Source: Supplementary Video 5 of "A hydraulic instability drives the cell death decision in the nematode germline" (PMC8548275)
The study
The authors examine how germ cells in the adult C. elegans hermaphrodite gonad come to grow or die. Germ cells surround a central cytoplasmic compartment, the rachis, and connect to it through openings called rachis bridges. An infrared laser method, FLUCS, is used to move cytoplasm through the bridge of a chosen cell.

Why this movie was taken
It is the control (FLUCS CTRL). The laser switches rapidly between pumping into and out of one cell (white arrow), giving a light dose similar to one-way pumping but designed to cause no net flow. The worm (strain SWG121) is a paralysed young adult; the view is a central cross-section of the gonad. Magenta: LifeAct::mKate (F-actin). Cyan: nmy-2::GFP (non-muscle myosin II) and Dendra::his-66 (histone, nuclei), sharing one colour. Labels show laser on or off. Treatment lasts about 15-20 min; afterwards stacks were taken every 15 min for 3 h. The printed clock runs from 00:00:00 to 03:10:00 (apparently h:min:s). Scale bar 5 µm.

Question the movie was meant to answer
What, if anything, happens to the targeted cell and its connection to the rachis during and after the control laser treatment?

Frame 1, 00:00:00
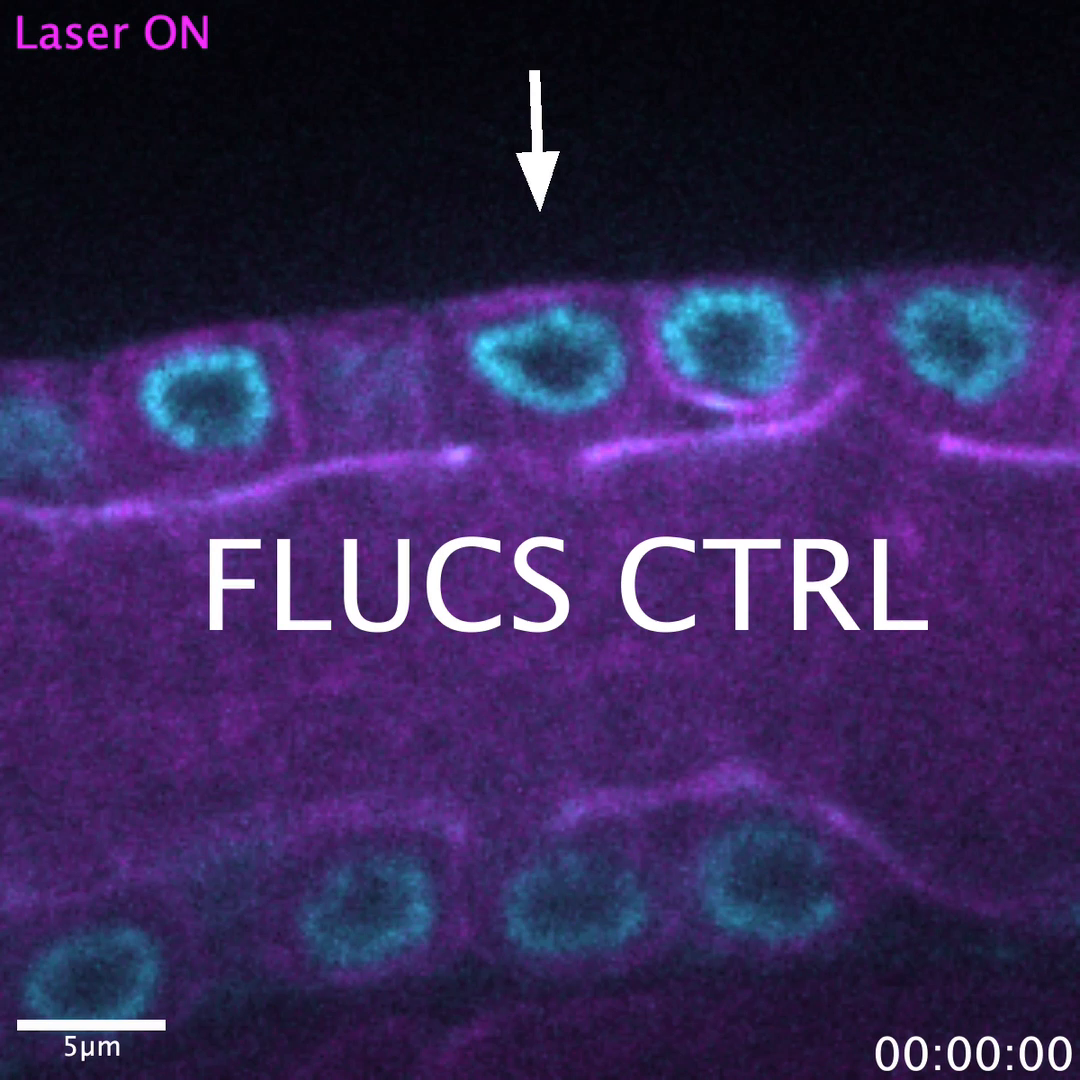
The adult hermaphrodite germline is a syncytium. Germ cells form a single layer around the rachis, a shared cytoplasmic core, and each normally opens into it through a rachis bridge. From other work, cytoplasm flows through these bridges to feed growing oocytes, while some germ cells shrink and die. An actomyosin cortex lines the rachis and rims the bridges, and its tension probably helps set bridge size. The control laser pumps back and forth at one cell, so it tests whether light and heat without net flow alter that cell or its bridge.

At the start of treatment, the targeted cell looks healthy and connected. LifeAct and NMY-2 mark a bright rachis lining that stops on either side below it, leaving an opening of roughly 3.5-4 µm where cytoplasm is continuous with the rachis. Its histone-labelled chromatin surrounds a dark centre, probably the nucleolus, as in other nuclei here; this arrangement suggests meiotic prophase, likely pachytene.

The neighbour on one side differs: a curved actomyosin band hugs its nucleus, separate from the rachis lining, and no bridge is visible. It may be small or closing off, or its bridge may lie outside this plane. The next cell beyond it has an open bridge. One frame cannot show flow or any laser response.

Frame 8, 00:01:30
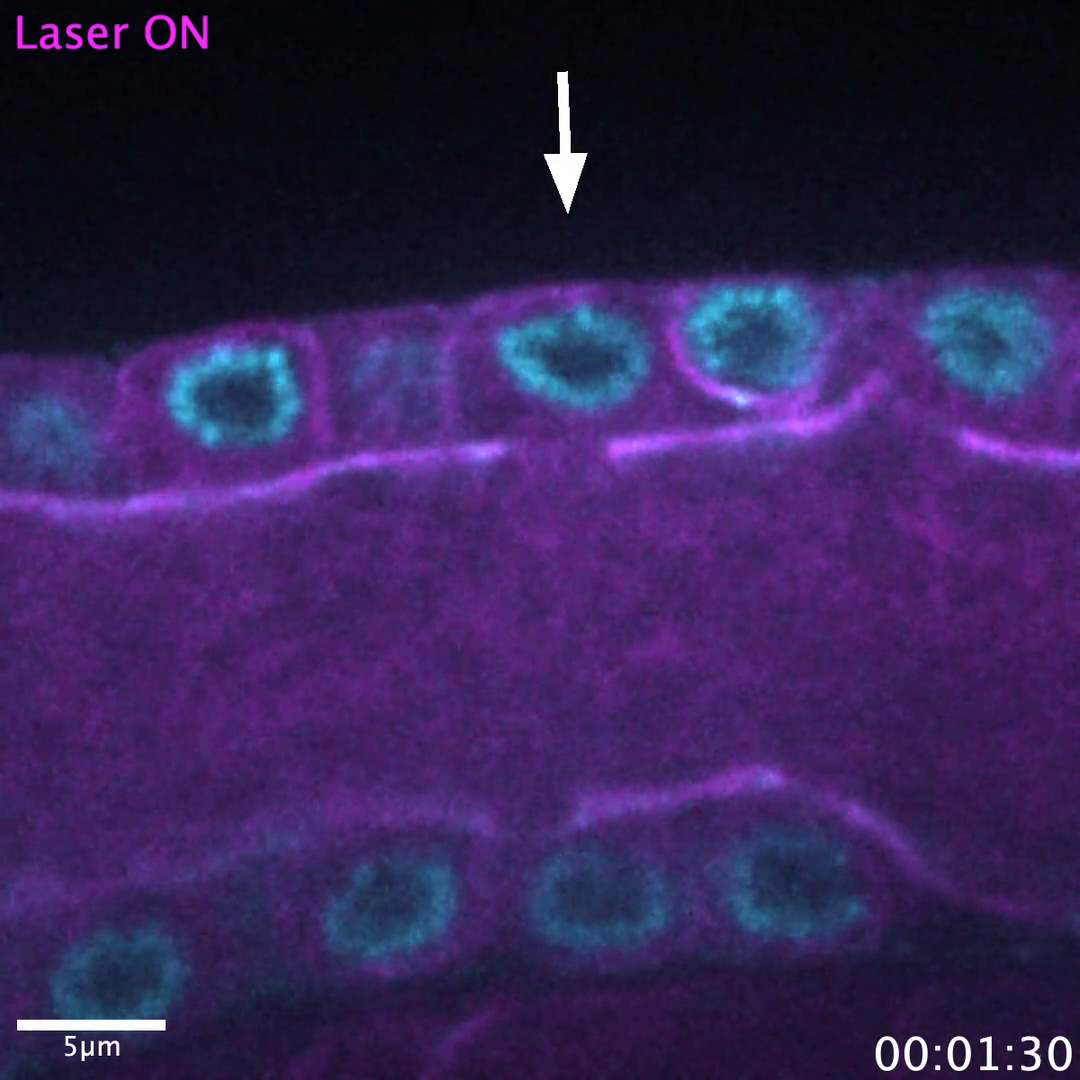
The targeted germ cell keeps its shape and its connection through the first 90 seconds of back-and-forth pumping. Its bridge stays open at about 3.5 µm, within measurement error of the starting width, and the actomyosin lips on either side neither close across the opening nor pull back. Its nucleus keeps the same tapered outline and chromatin ring, and the cell shows no obvious swelling or shrinkage. This fits alternating pushes that largely cancel, with no rapid contractile response to the light or heat, although the frames do not show the flow itself. Both germ-cell rows shift together by about 1 µm, so the whole gonad has drifted rather than cytoplasm carrying one cell along.

In the neighbour, the band hugging the nucleus is more distinct, with a brighter spot at its base. Actomyosin may be accumulating there, but cell borders elsewhere have also sharpened, so a slight focus change could explain it. Whether this cell is closing off remains unresolved.

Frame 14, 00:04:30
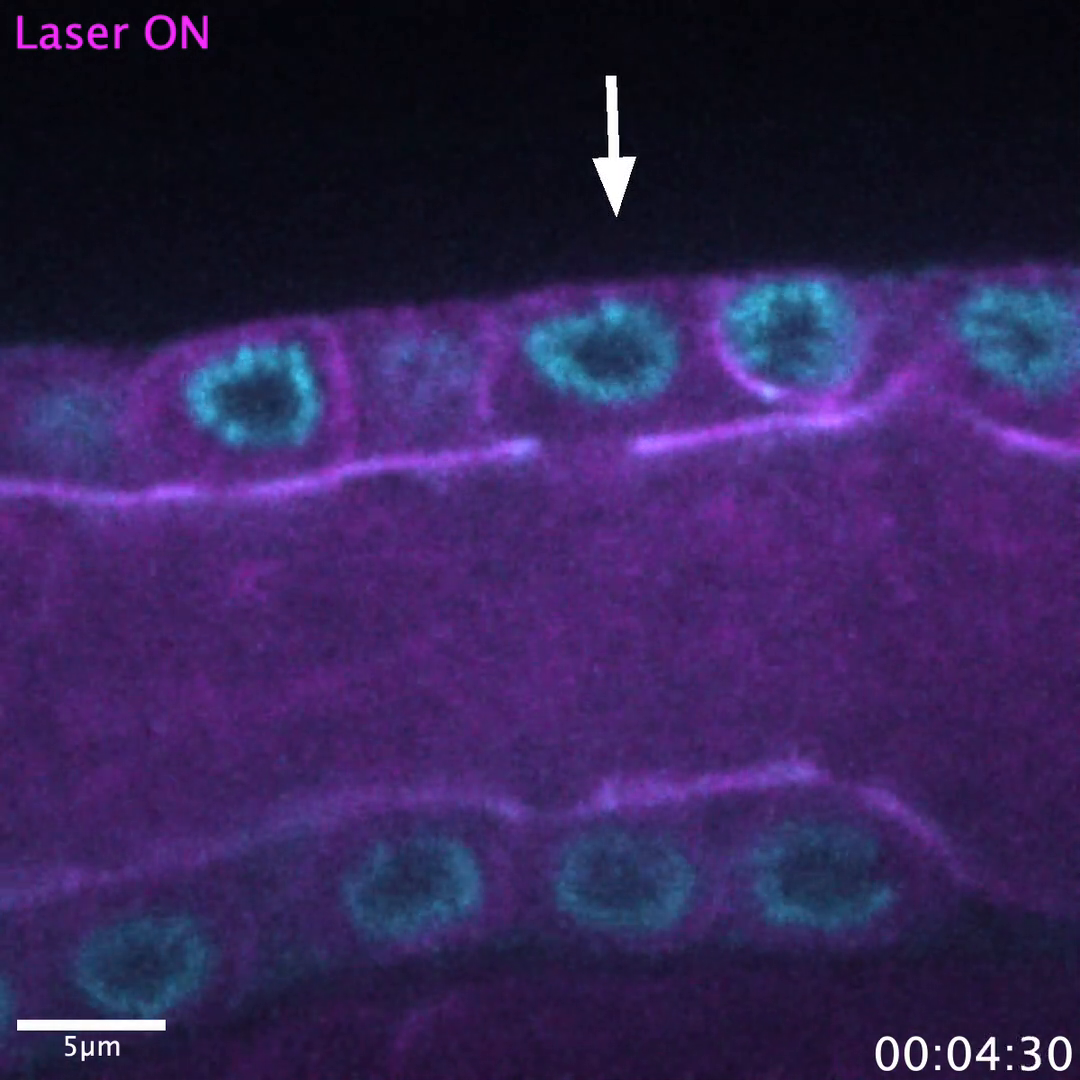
The targeted cell tolerates another three minutes of alternating pumping without swelling, shrinking or losing its bridge. Its side walls stay about 7.5-8 µm apart and its chromatin still rings a dark centre, as expected if inward and outward pushes cancel. The bridge measures about 3.2 µm against 3.5 µm before, mostly because the lining on one side now reaches slightly further in.

That could be slight actomyosin tightening, but more likely the section has shifted: the gap across the rachis, below untreated cells, also looks narrower, and a new break has appeared in the lining nearby. Germ cells in both rows have also drifted the same way by roughly 0.7-1.2 µm.

In the neighbour, the actomyosin band and its bright basal spot persist without obvious tightening. This suggests a stable cortex around a small or closed-off cell rather than rapid constriction now, although a bridge outside this plane remains possible.

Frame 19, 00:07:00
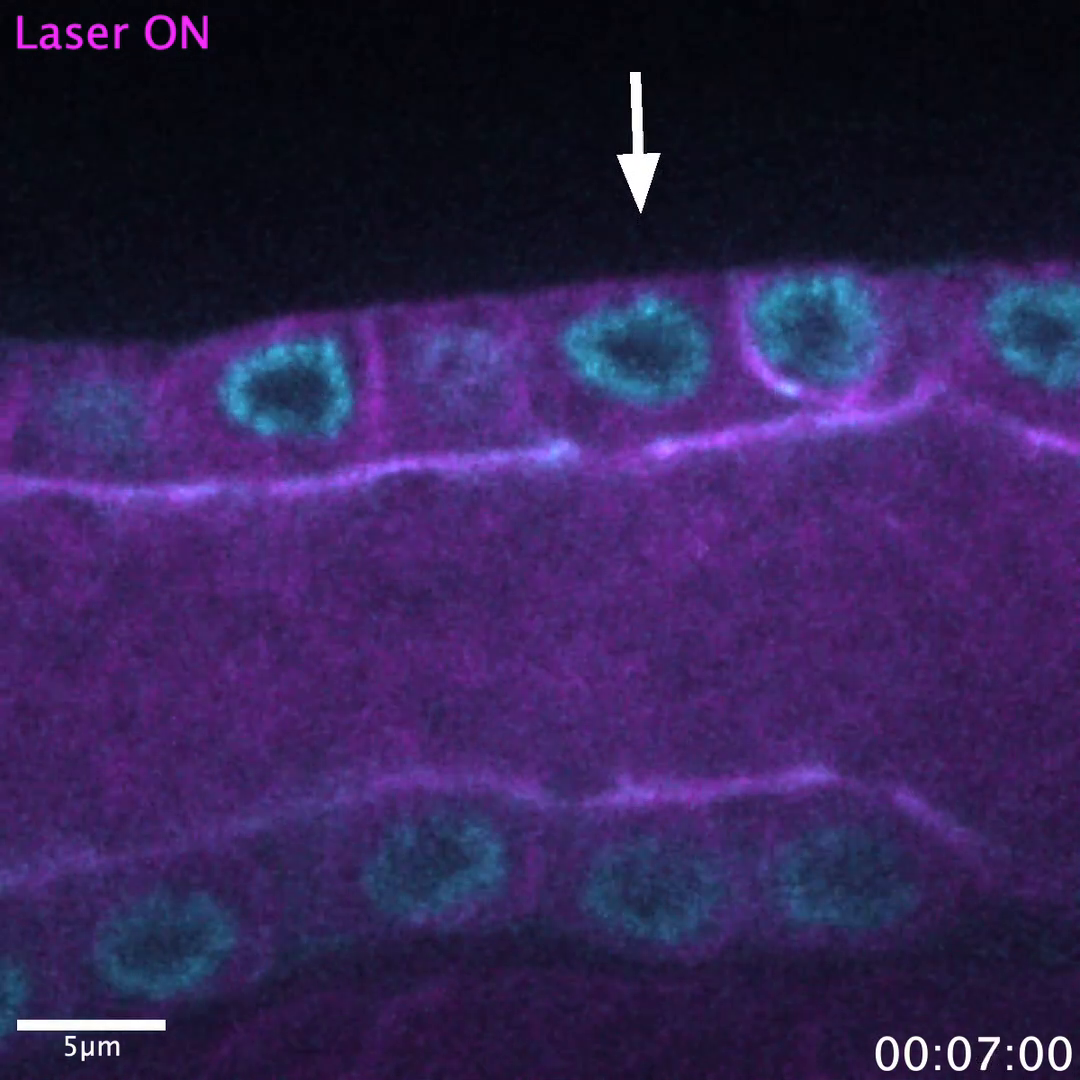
The targeted cell's bridge now appears to be narrowing. Its opening still measures about 3 µm at 05:00, then shrinks over the next minute and a half to roughly 2.2-2.4 µm. The NMY-2 signal has become more prominent at one lip, and faint, diffuse F-actin now lies between the lips. Myosin-driven tightening of a contractile rim would produce this pattern, and the steady trend exceeds frame-to-frame flicker.

A shift in the optical section remains a strong alternative: slicing a round bridge nearer its edge would shorten the gap and graze the rim. In support, the untreated gap across the rachis has also nearly disappeared, a neighbouring out-of-plane nucleus is changing in appearance, and both germ-cell rows have drifted about another 1 µm. A single plane cannot separate these explanations.

The cell itself shows no clear volume change, and its chromatin ring remains intact, so there is no sign of net filling, emptying or acute damage. The neighbour's actomyosin band persists without obvious tightening.

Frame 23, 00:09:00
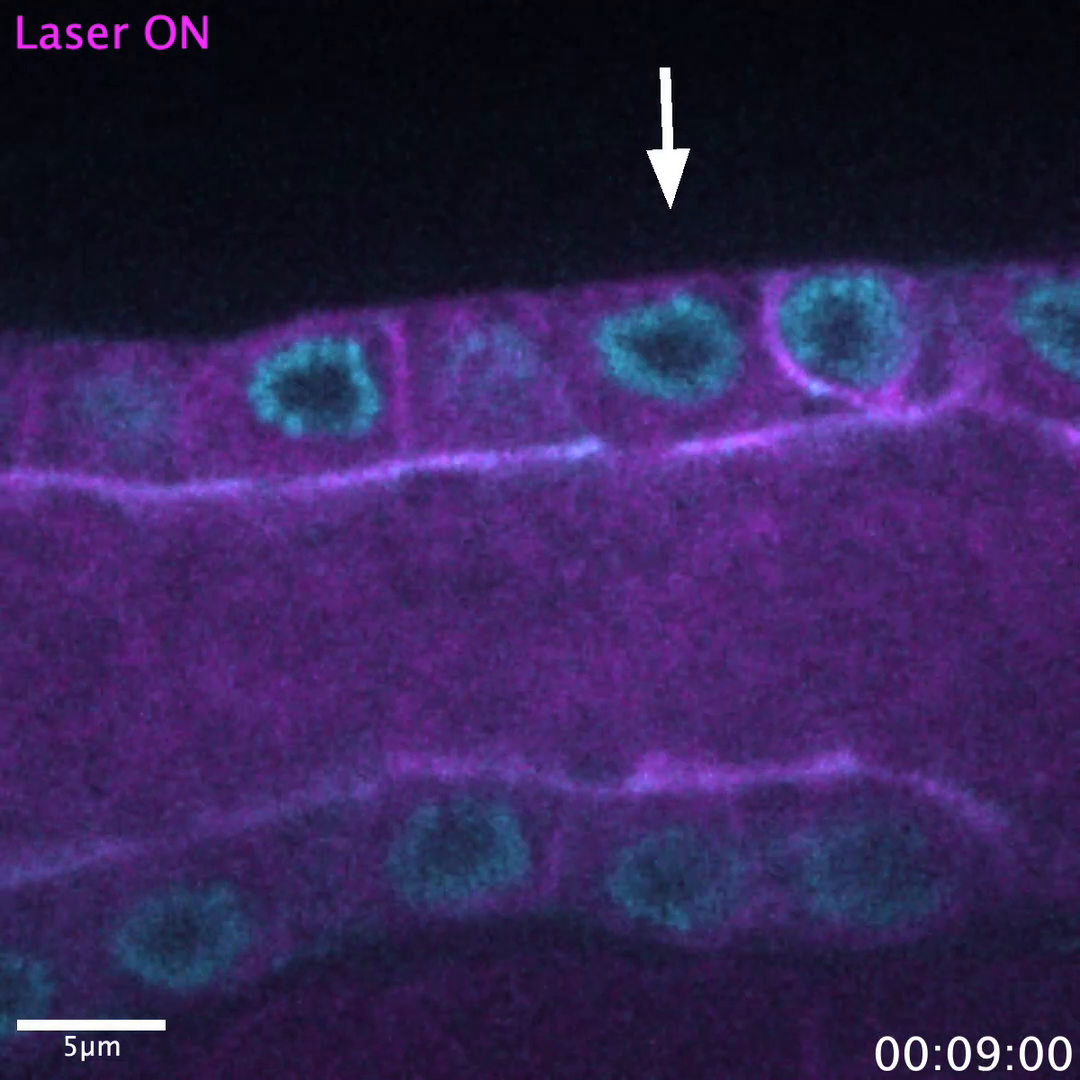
The targeted cell's bridge has stopped narrowing. Its opening stays at roughly 2-2.4 µm through two more minutes of pumping, and the faint F-actin between the lips never becomes a continuous barrier. The bright spot at the lip nearer the banded neighbour fades, while the opposite lip keeps its NMY-2 signal. Myosin that was steadily closing a contractile rim should have kept tightening it, so the earlier narrowing is better explained by a shifted section or a small tension change that has settled. The lining across the rachis has meanwhile become nearly continuous below untreated cells, which favours the shift. The targeted cell's nucleus and outline remain unchanged, with no sign of net filling or emptying.

In the neighbour, the actomyosin band now shows on both sides of the nucleus, forming a cup whose base meets the rachis lining. This cell is probably small and nearly sealed off, but its nucleolar region has also cleared, so the plane may simply cut it more centrally.

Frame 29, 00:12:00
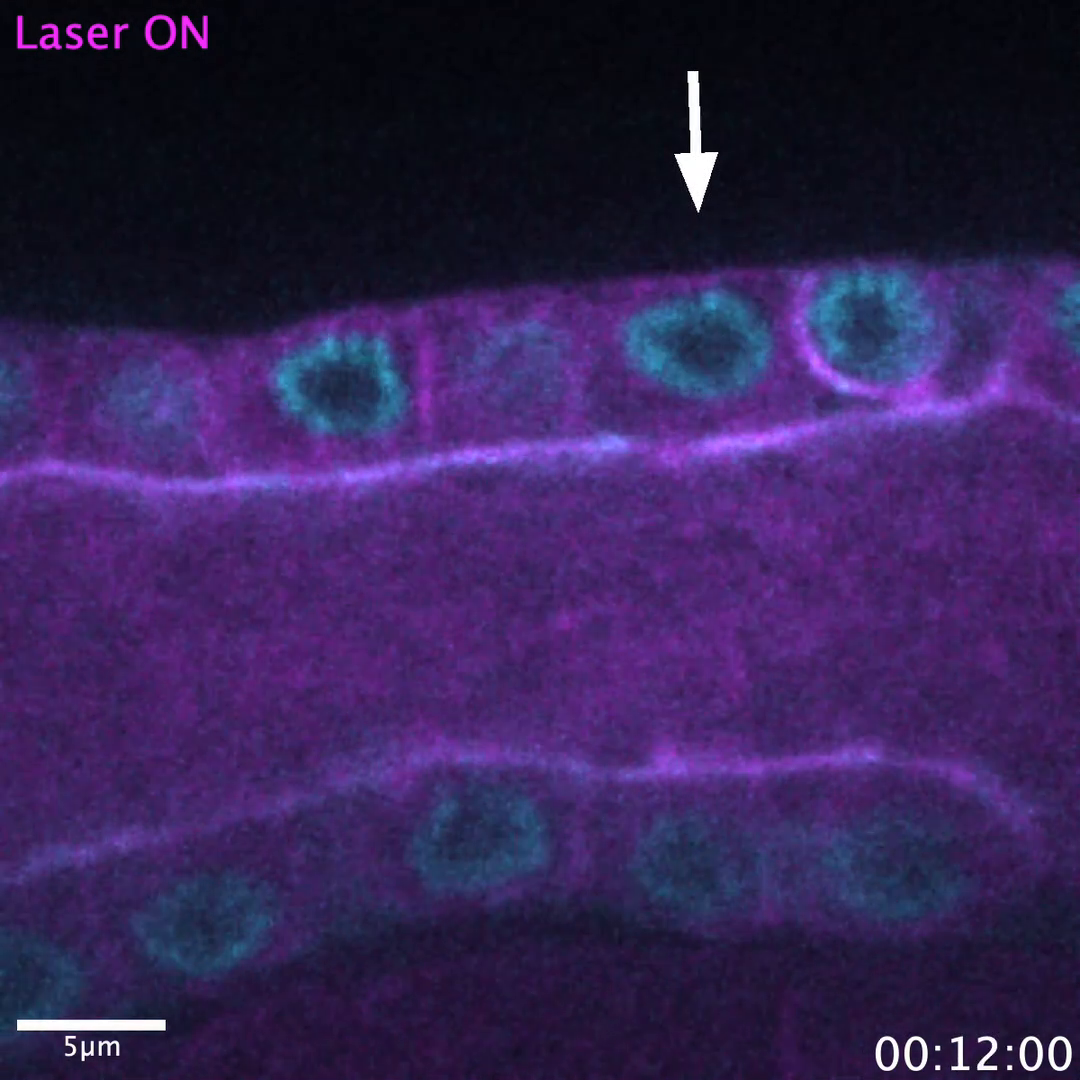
The targeted cell's bridge keeps its width while faint F-actin gathers in it. The NMY-2-marked lips remain about 2-2.4 µm apart from 9 to 12 minutes, but diffuse F-actin now extends from the lip nearer the banded neighbour, so the actin-poor part looks only about 1.5 µm wide. A contracting rim should draw its myosin lips together, and in untreated germ cells filmed by the same authors a closing bridge gathers NMY-2 into a bright ring and then a spot within about 15 minutes. Neither happens here. Loose actin around a stable rim, or a section grazing the rim, fits better; the untreated nuclei across the rachis have dimmed and blurred, as a shifting plane would cause. The cell stays about 7.5-8 µm wide and its chromatin ring persists around a smoother nuclear outline, giving no sign of net filling, emptying or acute damage.

The neighbour now looks more like a separate, rounded cell. Its actomyosin cup stands clear of the rachis lining over part of its base, with small dark spaces beside it. It may be cellularising, a step that accompanies germ cell death in other work (PMC6053125), but its chromatin is uncondensed and it was already distinctive at the start, so the laser is unlikely to have initiated this.

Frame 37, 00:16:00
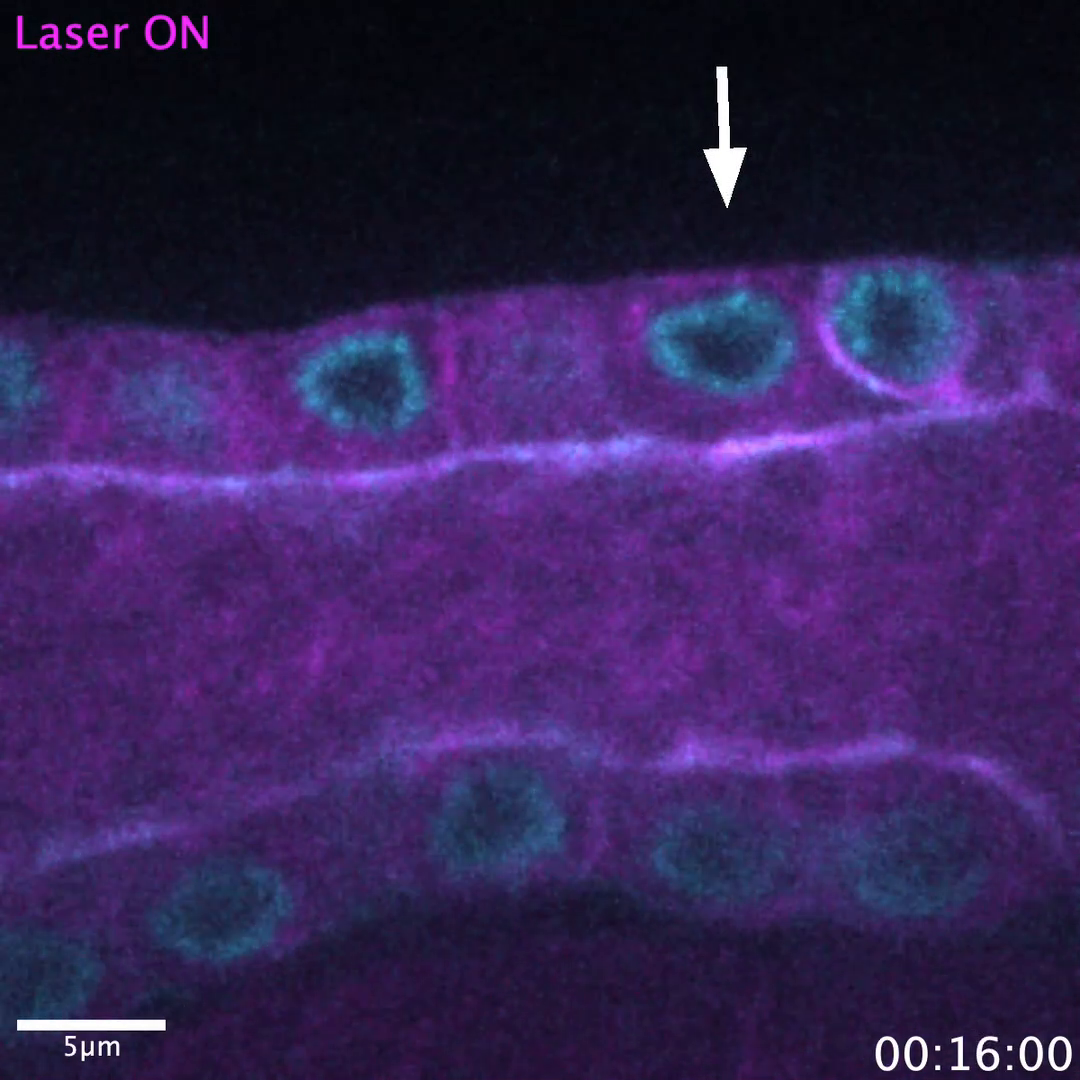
The targeted cell's bridge stays open to the end of this pumping sequence at the same width as at 9 minutes. Its NMY-2-marked lips remain about 2-2.4 µm apart through 16 minutes, and the gap varies only in how much diffuse F-actin lies in it. The lip nearer the banded neighbour has become brighter in both F-actin and NMY-2, without advancing across the opening. Local actomyosin assembly on the rim could cause this, but so could a section running along the rim. A partial gap has returned in the lining across the rachis, below untreated cells, so the section is still moving. The narrowing of the first seven minutes therefore did not progress towards closure. The targeted nucleus keeps its chromatin ring, now around a clearer centre, and the cell remains about 6 µm tall, with no obvious net filling or emptying.

The rachis beside the cell has slimmed in this section from about 12 µm at the start to 10.5 µm, while the germ cells have not grown taller.

The neighbour's cup now appears to meet the rachis lining at its base, and its far side is fainter. The separation noted at 12 minutes is therefore not advancing, and its cellularisation remains uncertain.

